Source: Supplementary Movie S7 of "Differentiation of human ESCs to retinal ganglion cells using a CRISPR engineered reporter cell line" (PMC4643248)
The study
The authors engineer human H7 embryonic stem cells so that cells expressing the retinal ganglion cell gene BRN3B also make a membrane-targeted mCherry. They differentiate the cells in adherent culture, purify mCherry+ cells by FACS, and examine their identity, structure and physiology.

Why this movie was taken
It is part of the characterization of the sorted mCherry+ cells in culture. The cells were transduced with an AAV2 virus carrying a mitochondria-targeted EGFP-mCherry (green-red) reporter. Only red fluorescence is shown, one week after transduction; the cells' own membrane mCherry is also red, so it may contribute to the signal. Single panel, live imaging on an EVOS system at 37 °C, one image every 15 min for about 18 h (70 frames in the file). No clock or scale bar is visible in the first and last frames, and the objective is not stated.

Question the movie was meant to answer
How is the red mitochondrial reporter signal distributed in the sorted cells and their processes, and what, if anything, happens to it over many hours?

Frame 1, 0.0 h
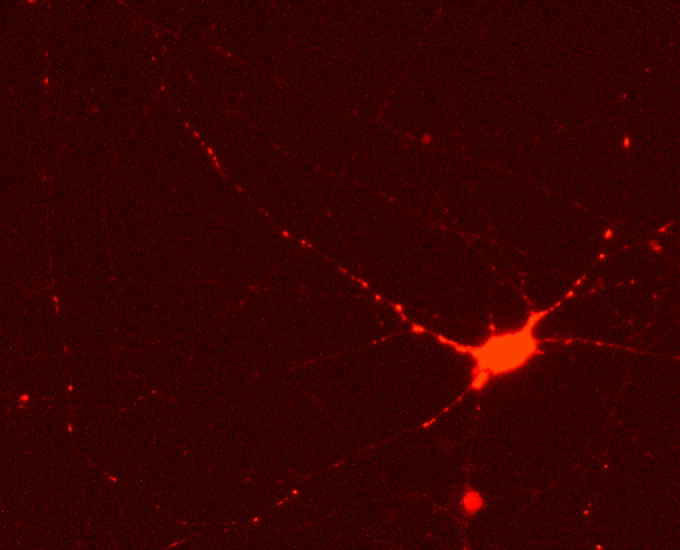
A human stem cell-derived neuron, sorted for BRN3B-driven mCherry and therefore probably a retinal ganglion cell, is keeping a mitochondrial population spread through a branched arbor. In neurons generally, kinesin carries mitochondria outward along microtubules, dynein brings them back, and many park where ATP and calcium buffering are needed. The viral EGFP-mCherry tag marks these organelles. EGFP is quenched in acidic lysosomes while mCherry persists (as with the similar tandem reporter in PMC6961211), so the red signal alone cannot separate working mitochondria from those delivered for degradation. The movie asks whether this distribution holds or is remodelled over 18 h; at 15-min sampling, it can show net redistribution but not individual fast runs.

At the start the neuron is multipolar and looks intact, with several thin neurites leaving a compact soma. The soma and thick neurite bases are so bright that their organelles merge, consistent with a dense perinuclear pool plus membrane mCherry. Along the neurites the signal breaks into separate puncta and short rods, closely spaced near the soma and sparser farther out, probably single mitochondria or small clusters. The faint continuous line between them is probably membrane mCherry; on the straight neurite opposite the long one it reaches the edge of the field. Dimmer neurites with scattered puncta, probably partly from other cells, cross the field. A thin, faint process runs from the soma to a smaller round body, which could be another cell or a dying remnant.

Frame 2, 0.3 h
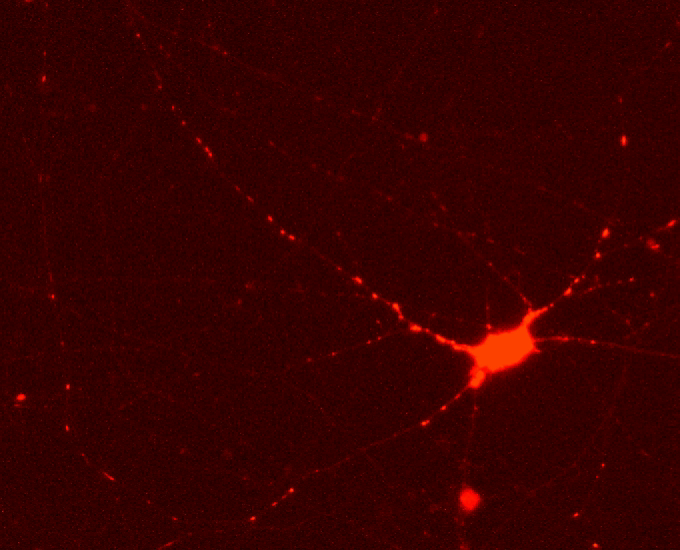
Within one 15-min interval the neuron repositions a subset of its mitochondria while most hold their places, the usual neuronal mix of parked and motile organelles. The larger puncta on the thick neurite bases keep their spacing relative to the soma, as expected for docked mitochondria or stable clusters. Farther out, the long neurite's row of puncta is respaced, with spots in a stretch that was nearly empty. The thin side branch near its base now carries signal farther from the soma, and on the lower neurite a close pair looks more like one spot.

These changes fit microtubule-based transport, with possible contact or fusion in the pair, but organelle identity and direction cannot be traced across one gap. Some faint distal puncta may simply have come into focus, since several dim neurites also look clearer. The soma and arbor are otherwise unchanged, with no sign of retraction or wholesale mitochondrial withdrawal. The round body below is also unchanged.

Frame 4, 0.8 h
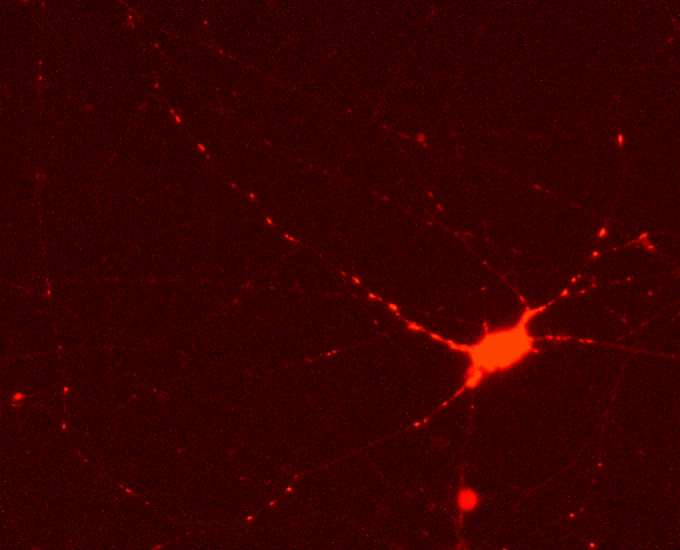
The neuron's mitochondria keep being redistributed along an arbor that holds its shape, and some now move far enough to follow. On the forked neurite next to the soma, a bright distal spot disappears from its outer position, and a similar one appears beside a nearly stationary cluster closer to the soma, mostly within the last 15 min. This fits dynein-driven return of a mitochondrion or degradative organelle, though a small neurite tip pulling back could look similar. On a dim neurite far from this soma, a rod advances in the same direction over both intervals; its net progress is slow, perhaps because runs alternate with pauses.

Puncta on the long neurite regroup into fewer, wider-spaced clusters, while those near the soma stay put. A close pair now sits midway along the thin side branch, whose base is emptier. On the lower neurite two spots are resolved again, so contact or overlap now seems likelier than the fusion I suggested.

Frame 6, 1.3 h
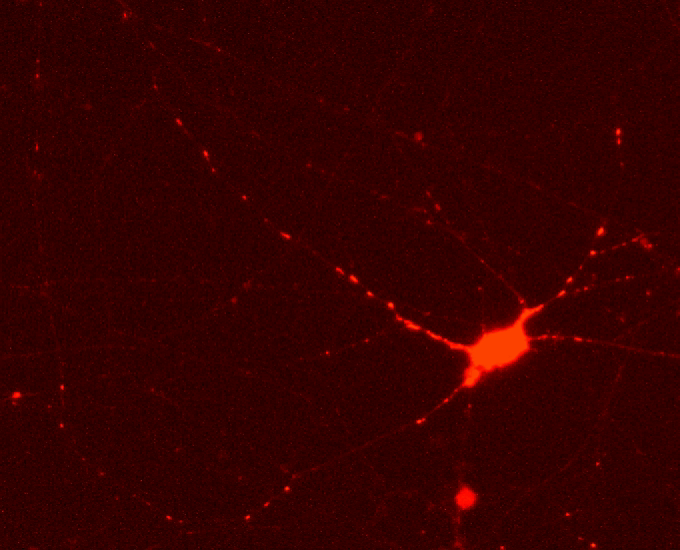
The neuron still divides its mitochondria between docked sites and mobile stretches, and pauses now show more clearly. The large clusters along the soma-proximal half of the long neurite hold their places, probably through anchoring to microtubules or actin, while smaller puncta around them are respaced. One more distal spot fades and stays faint, and a new bright one forms just beyond the docked clusters, where several tiny puncta had been strung out, so they may have gathered there.

On the distant dim neurite, a rod resembling the one followed earlier lies farther along by 1.0 h, then stays put, supporting runs interrupted by long pauses. Beyond the forked neurite, a single bright spot becomes two by 1.3 h: either fission or the parting of two touching organelles. The lower neurite's pair, still separate at 1.0 h, touches again, which favours repeated contact over lasting fusion. On the side branch one punctum stays and others appear nearer its base, partly refilling it. The soma and arbor remain intact.

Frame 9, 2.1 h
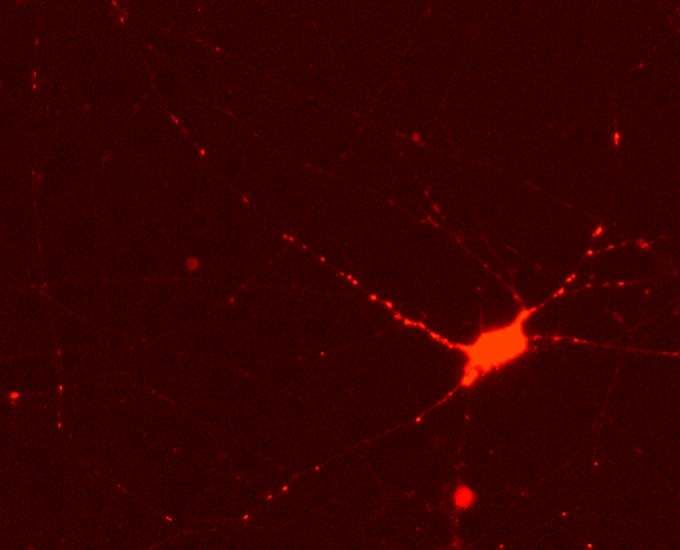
The neuron now shows a clear outward delivery. On the lower neurite the touching pair separates after 1.6 h: one member stays put, while a punctum appears well beyond it at 1.8 h and about as far again by 2.1 h, nearing the distal cluster. This fits kinesin-driven transport of one partner, and confirms that the pair had only been in contact. Traffic also runs the other way. On the side branch, a punctum moves toward the base and is gone by 1.8 h, probably into the parent neurite, past one that never moves.

Gathering looks reversible too. The bright cluster on the long neurite breaks into small puncta by 1.8 h, and others spread into the gap before the docked clusters. Beyond the forked neurite, the two spots merge, part and merge again, so touching organelles now seem likelier than fission.

A dim round body appearing by 1.8 h is probably a drifting cell or debris. The arbor remains intact.

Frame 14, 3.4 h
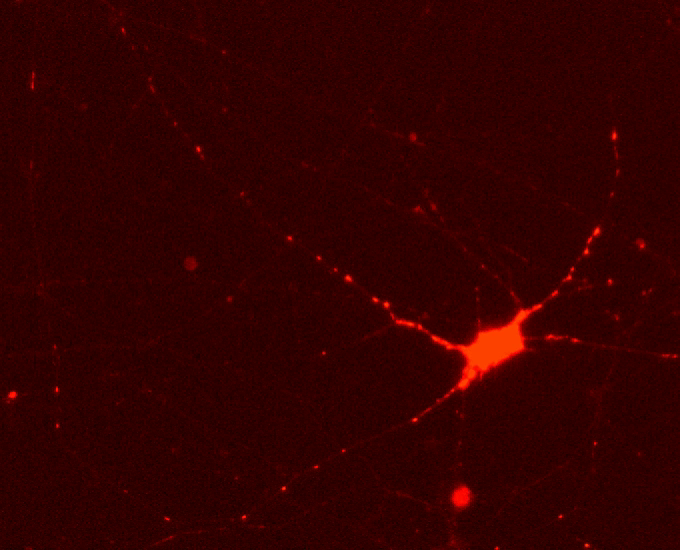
The neuron is now changing its arbor as well as its traffic. Of the two side branches beyond the fork, the outer one shrinks to a stub by 2.3 h and is gone by 3.4 h, its faint membrane line included, so it has probably retracted rather than merely emptied. The inner one fills with puncta until 2.6 h, then keeps only a few near its base. The remaining branch instead gains a row of puncta, linking it by 3.4 h to a bright, nearly stationary spot farther out. A faint line already ran between them, so this is probably supply to an existing neurite.

The long neurite also sends out a process. Its thin side branch had faded by 2.3 h, leaving one parked punctum. From about 2.9 h a broad, smooth tip leaves the same place, and by 3.4 h it has covered about half the distance to that punctum. It resembles a growth cone with few mitochondria behind it. The parent neurite bends sharply where the process leaves, perhaps pulled by it, and the soma outline becomes more angular. Puncta near this neurite's base form elongated stretches, from crowding or fusion. Far along the long neurite's path, a punctum reaches a new position by 2.9 h and then stays.

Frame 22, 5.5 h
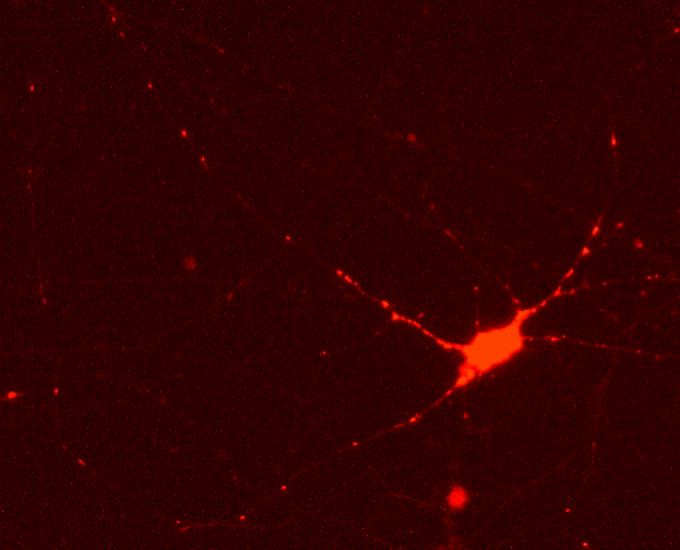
The neuron is regrowing processes that it had lost, while moving mitochondria between branches. On the long neurite, the smooth process reaches the parked punctum by 3.9 h, about one soma length from its origin, but its line fades again by 5.0 h. Beyond the fork, a process with a fan-shaped tip appears at 4.4 h where the outer side branch had been, lengthens until 5.2 h and partly withdraws by 5.5 h. A fan-shaped tip is typical of growth cones, and in developing fish retina, retinal ganglion cell dendrites also extend and retract in an exploratory way (PMC2988773). The retained branch meanwhile loses most of the puncta linking it to its outer spot by about 4.4 h, as the inner side branch refills.

On the long neurite, strung-out puncta consolidate into an elongated cluster between 3.4 and 4.4 h, leaving a bare stretch beyond it. The cluster then holds, suggesting capture and docking. Much farther along, one elongated signal becomes two spots that draw apart in opposite directions until about 4.7 h, and then move little. Fission or separation of touching organelles, followed by kinesin and dynein runs, would fit.

On the lower neurite, one punctum moves soma-ward by about 4.2 h and stops, while the docked one nearer the soma stays. The soma and main neurites remain intact.

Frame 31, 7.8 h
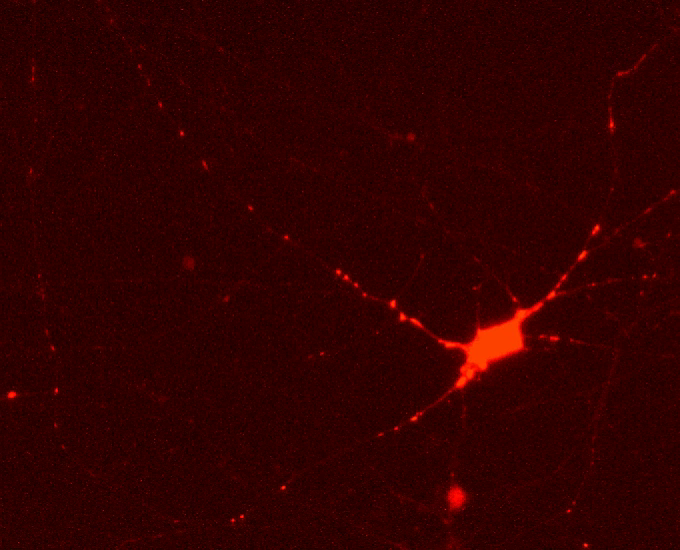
The neuron is extending some processes while losing part of another. Beyond the fork, the tip of the regrowing outer side branch advances from 6.3 h and leaves the field at about 7.0 h. It follows a straighter course than the original branch, so this is probably renewed growth rather than refilling. A second process sprouts from a docked cluster on the long neurite at 6.5 h, and its bright tip lies nearly a soma length away by 7.8 h. The neurite opposite the long one does the reverse: a spot near its far end moves soma-ward between 5.5 and 6.0 h, and by about 7.8 h the faint line beyond has fallen to roughly a third of its earlier brightness. Its outer part is probably retracting or thinning.

Mitochondria also enter neurites that already exist. The sharply bent path beyond the retained branch's outer spot, faintly visible in earlier hours, carries long rods at 7.3–7.8 h. On the long neurite, the elongated cluster separates into a row of spots, suggesting a chain of touching organelles rather than one fused mitochondrion. A punctum settles in the bare stretch beyond by 6.8 h, among others that never move.

The thin process below the soma still carries signal nearly to the round body. The soma is more angular but intact.

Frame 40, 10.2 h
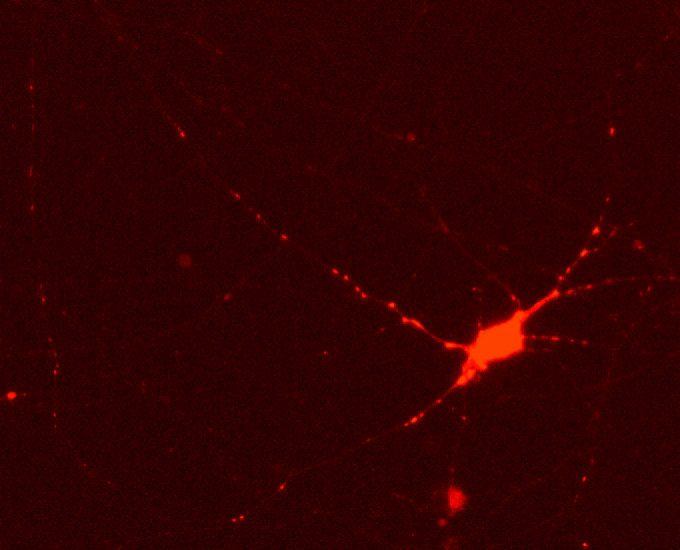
The neuron does not sustain its recent growth and resupply. On the outer side branch, a bright rod moves soma-ward from 8.1 to 9.4 h, and by 9.9 h only a short process remains, so the branch has probably withdrawn again. The process from the long neurite's docked cluster reaches a crossing neurite by about 8.9 h, stays until 9.7 h and then thins almost away, which would fit an exploratory contact that did not hold. The bent path beyond the outer spot largely empties by 8.9 h while the spot stays, consistent with mobile organelles leaving past a docked one.

The neurite opposite the long one, whose outer part has now almost vanished, sends puncta away from the soma until 9.7 h, and by 10.2 h the outermost has come partly back. On the long neurite, a punctum paused through 9.4 h lies closer to the soma by 9.9 h, fitting a brief dynein-driven return after a long stop. The outer puncta of the lower neurite's proximal row move in as its inner cluster brightens, so they probably gathered there. On the thin process below the soma, a punctum appears and parks.

The round body becomes irregular, with a small satellite beside it by 9.9 h, favouring a degenerating cell or fragmenting remnant. The soma and main neurites remain intact.

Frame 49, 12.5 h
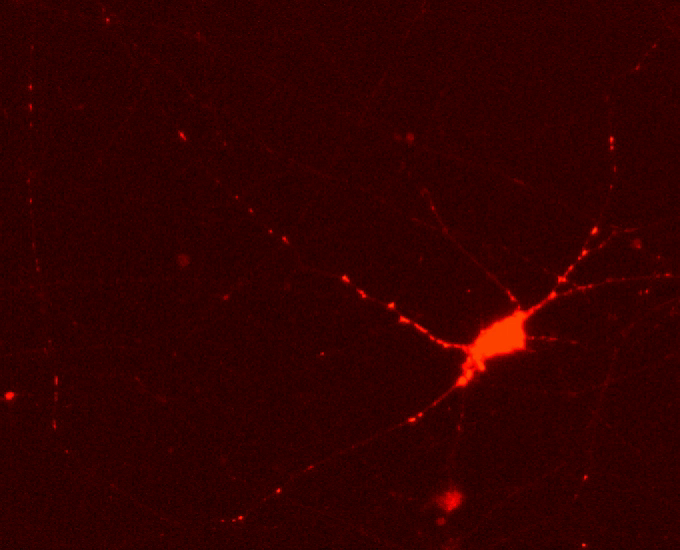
The neuron breaks up dense organelle accumulations near the soma while its finer processes keep changing. On the long neurite, the thick signal near its base thins from about 11 h and becomes a chain of short rods by 12.5 h, supporting touching organelles that spread apart, although fission is possible. Farther out, its strung-out puncta hold until 12.0 h, then give way to one bright spot near the soma-side end of the row, probably by soma-ward gathering.

The fork stem likewise becomes slimmer and more beaded, as a bright cluster appears at the fork by 11.5 h and stays, suggesting capture at a branch point. The soma lengthens slightly and shifts toward the fork, perhaps under tension from it. The outer side branch extends once more at 11.7–12.5 h. The outer spot of the retained branch stays within the same short stretch, where it has shifted to and fro since early in the movie, so it is tethered rather than fixed; signal also returns along the bent path beyond it.

Other processes are lost. A short, thin process on the soma loses its stalk by 12.5 h, leaving the punctum at its end behind. The neurite opposite the long one loses much of its earlier supply. Below the soma, the parked punctum creeps outward toward the round body, whose edge becomes more diffuse, consistent with continued degeneration.

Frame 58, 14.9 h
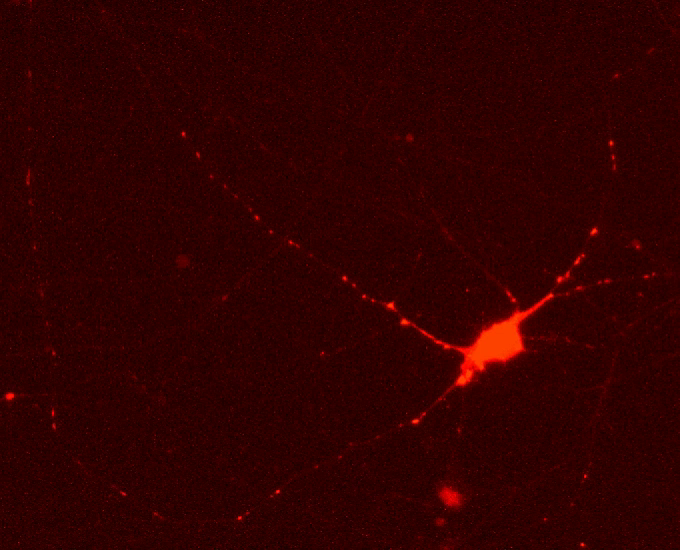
The neuron is spreading mitochondria into its outermost territory while pruning a branch nearer the soma. Along the long neurite, the gap before the far spot stays nearly empty until about 14.1 h, then fills with small, fairly evenly spaced puncta, reversing the gathering seen earlier. Two bright clusters nearer the soma never move. Net kinesin-driven export past docked organelles would fit.

The lower neurite does the same. Its inner cluster stretches into a short row at 13.0–13.6 h, then compacts again. Puncta appear beyond its distal cluster from 13.6 h, and by 14.9 h trace a curve toward the distant dim neurite. That neurite, which I suggested might belong to another cell, may be this one's continuation, perhaps the axon; crossing fibres remain possible.

Beyond the fork, the outer side branch shortens to a stub by 13.6 h and is gone by 14.3 h, a further retraction. The fork stem turns from beaded to smooth by 14.1 h, while the soma broadens and shifts slightly away from it, suggesting altered tension. The main neurites remain unbroken.

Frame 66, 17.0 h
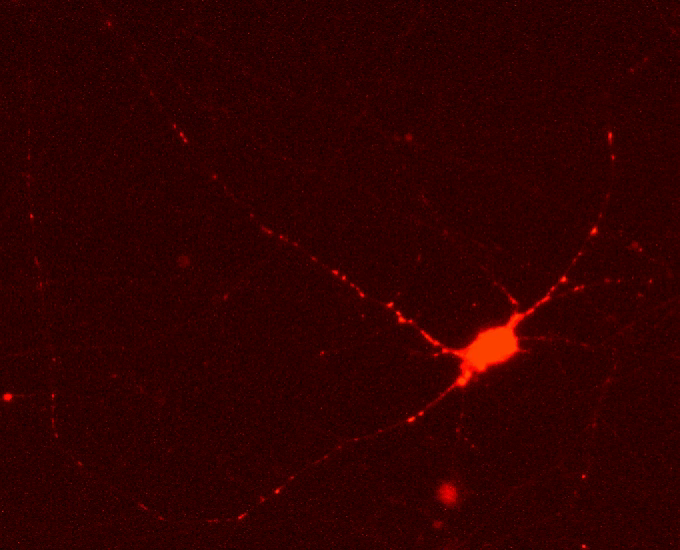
The neuron extends its mitochondrial supply farther while loosening accumulations near the soma. On the long neurite, the far spot stays, but from 16.2 h puncta mark a path well beyond it, one that carried puncta in the first hours. Net export into an existing distal segment is therefore likelier than growth of that length.

Nearer the soma, this neurite's smooth base separates into rods by 15.9 h. The two clusters I said never move elongate into smaller spots by 17.0 h, so they were long-lived but not permanent docks. The fork stem also becomes slim and beaded again, as the soma rounds up and shifts slightly farther away. The outer side branch beyond the fork has not returned.

Puncta now trace the lower neurite's curve more fully, strengthening its continuity with the distant dim neurite. If they are continuous, a rod there that advances between 16.2 and 16.7 h is returning soma-ward, probably by dynein.

Below the soma, puncta reveal a side branch that leaves the thin process and bends past the round body. No main neurite breaks.

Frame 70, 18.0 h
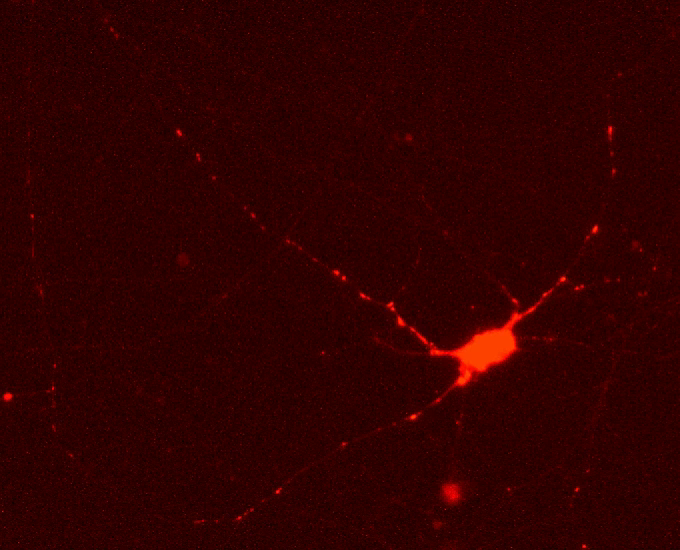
The neuron ends the movie intact, still redistributing mitochondria and again sending out short processes. Beside the long neurite's base, a faint, broad tip moves away from the soma at every step, covering about half a soma length in an hour and leaving a smooth, curved line with few puncta. This resembles an advancing growth cone whose membrane mCherry is visible with few mitochondria, as on the smooth process that grew nearby at 2.9–3.9 h. At the docked cluster farther along, a faint line also runs again to the spot left by the process that had thinned away, so that one is regrowing or refilling. The outer side branch beyond the fork stays absent.

Distal supply is again reversible: puncta linking the lower neurite's curve to the distant dim neurite mostly vanish by 17.7 h, while its inner cluster stays. On the long neurite, the far group spreads into separate spots, as the two loosened clusters nearer the soma persist as small pairs.

Below the soma, the bending branch loses its puncta, while the thin process still runs to the round body. Over 18 h, local supply and fine branches change repeatedly without wholesale withdrawal or arbor collapse; mCherry alone cannot show whether any organelles were degraded.

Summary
A human stem cell-derived neuron, probably a retinal ganglion cell, supplies a long branched arbor by moving mitochondria between a dense somatic pool and scattered resting sites, while its finer branches grow and retract. In neurons generally, kinesin and dynein drive this traffic and anchors hold parked organelles (for cultured retinal ganglion cells, see PMC9983700); the movie shows the movements, not the motors. From 0 to 2.1 h most large puncta hold their places while smaller ones move both ways, including an outward delivery along the lower neurite at 1.6–2.1 h. From 2.3 h the arbor changes too. The outer side branch beyond the fork retracts by 3.4 h, regrows on a new course at 4.4–7.0 h, withdraws by 9.9 h, extends again at 11.7–12.5 h and is gone by 14.3 h. Short processes grow from the long neurite at 2.9–3.9 and 6.5–8.9 h and fade within about an hour or two, and the neurite opposite loses its outer part at 6–8 h. From about 11 h accumulations near the soma loosen into short rods, and puncta spread distally at 14.1–17.0 h, partly withdrawing by 17.7 h. Another process lengthens beside the long neurite's base at 17.0–18.0 h. The soma and most main neurites stay intact, while a neighbouring round body dims and becomes irregular, probably degenerating.

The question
The movie answers this partly. The red signal is densest in the soma and proximal neurites, and forms discrete puncta and short rods, generally sparser, far into the arbor (0.0 and 1.3 h). It persists for 18 h but is repeatedly redistributed: some clusters stay, others disperse, and branches empty, refill, retract or regrow (compare 3.4, 7.0, 12.5 and 18.0 h). There is no wholesale loss or withdrawal. Parked puncta dim by roughly 15–30% without widening, so bleaching is likelier than loss of focus. Membrane mCherry probably contributes the faint continuous lines. In the paper's nanofiber movie, mCherry neurites imaged without mention of the viral reporter are continuous but also carry clumps, so some puncta here may not be mitochondria. The saturated soma hides its organelles and any change in amount. Without the EGFP channel, mitochondria cannot be separated from degradative organelles. Sampling every 15 min misses fast runs, and this is essentially one cell.

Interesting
First, the lower neurite's inner cluster and two spots farther along keep nearly the same places from 0.0 to 18.0 h while other puncta pass, join and leave. They may be lasting docking sites, perhaps at synapses or local energy demands. I am fairly sure of their positions, less of their function. Photoactivating their mitochondria would measure exchange; syntaphilin knockdown and synaptic or calcium markers would test anchoring.

Second, one neuron retracts and regrows the same side branch within hours, and on a different course. This resembles the exploratory dendrites of developing retinal ganglion cells (PMC2988773). I am fairly sure of the growth and retraction, since membrane line and tip change together, but not of the cause. Z-stacks with a separate membrane marker, and silencing or blocking contact with neighbours, would test whether activity or contact decides which branches last.

Third, the processes growing at 2.9–3.9 and 17.0–18.0 h have broad tips and few puncta, suggesting that growth cones can advance ahead of most mitochondria; the one at 6.5–8.9 h instead has a bright tip. My confidence is moderate. Faster imaging with actin and microtubule reporters and a spectrally distinct mitochondrial dye would show whether mitochondria follow growth or help to stabilize it.

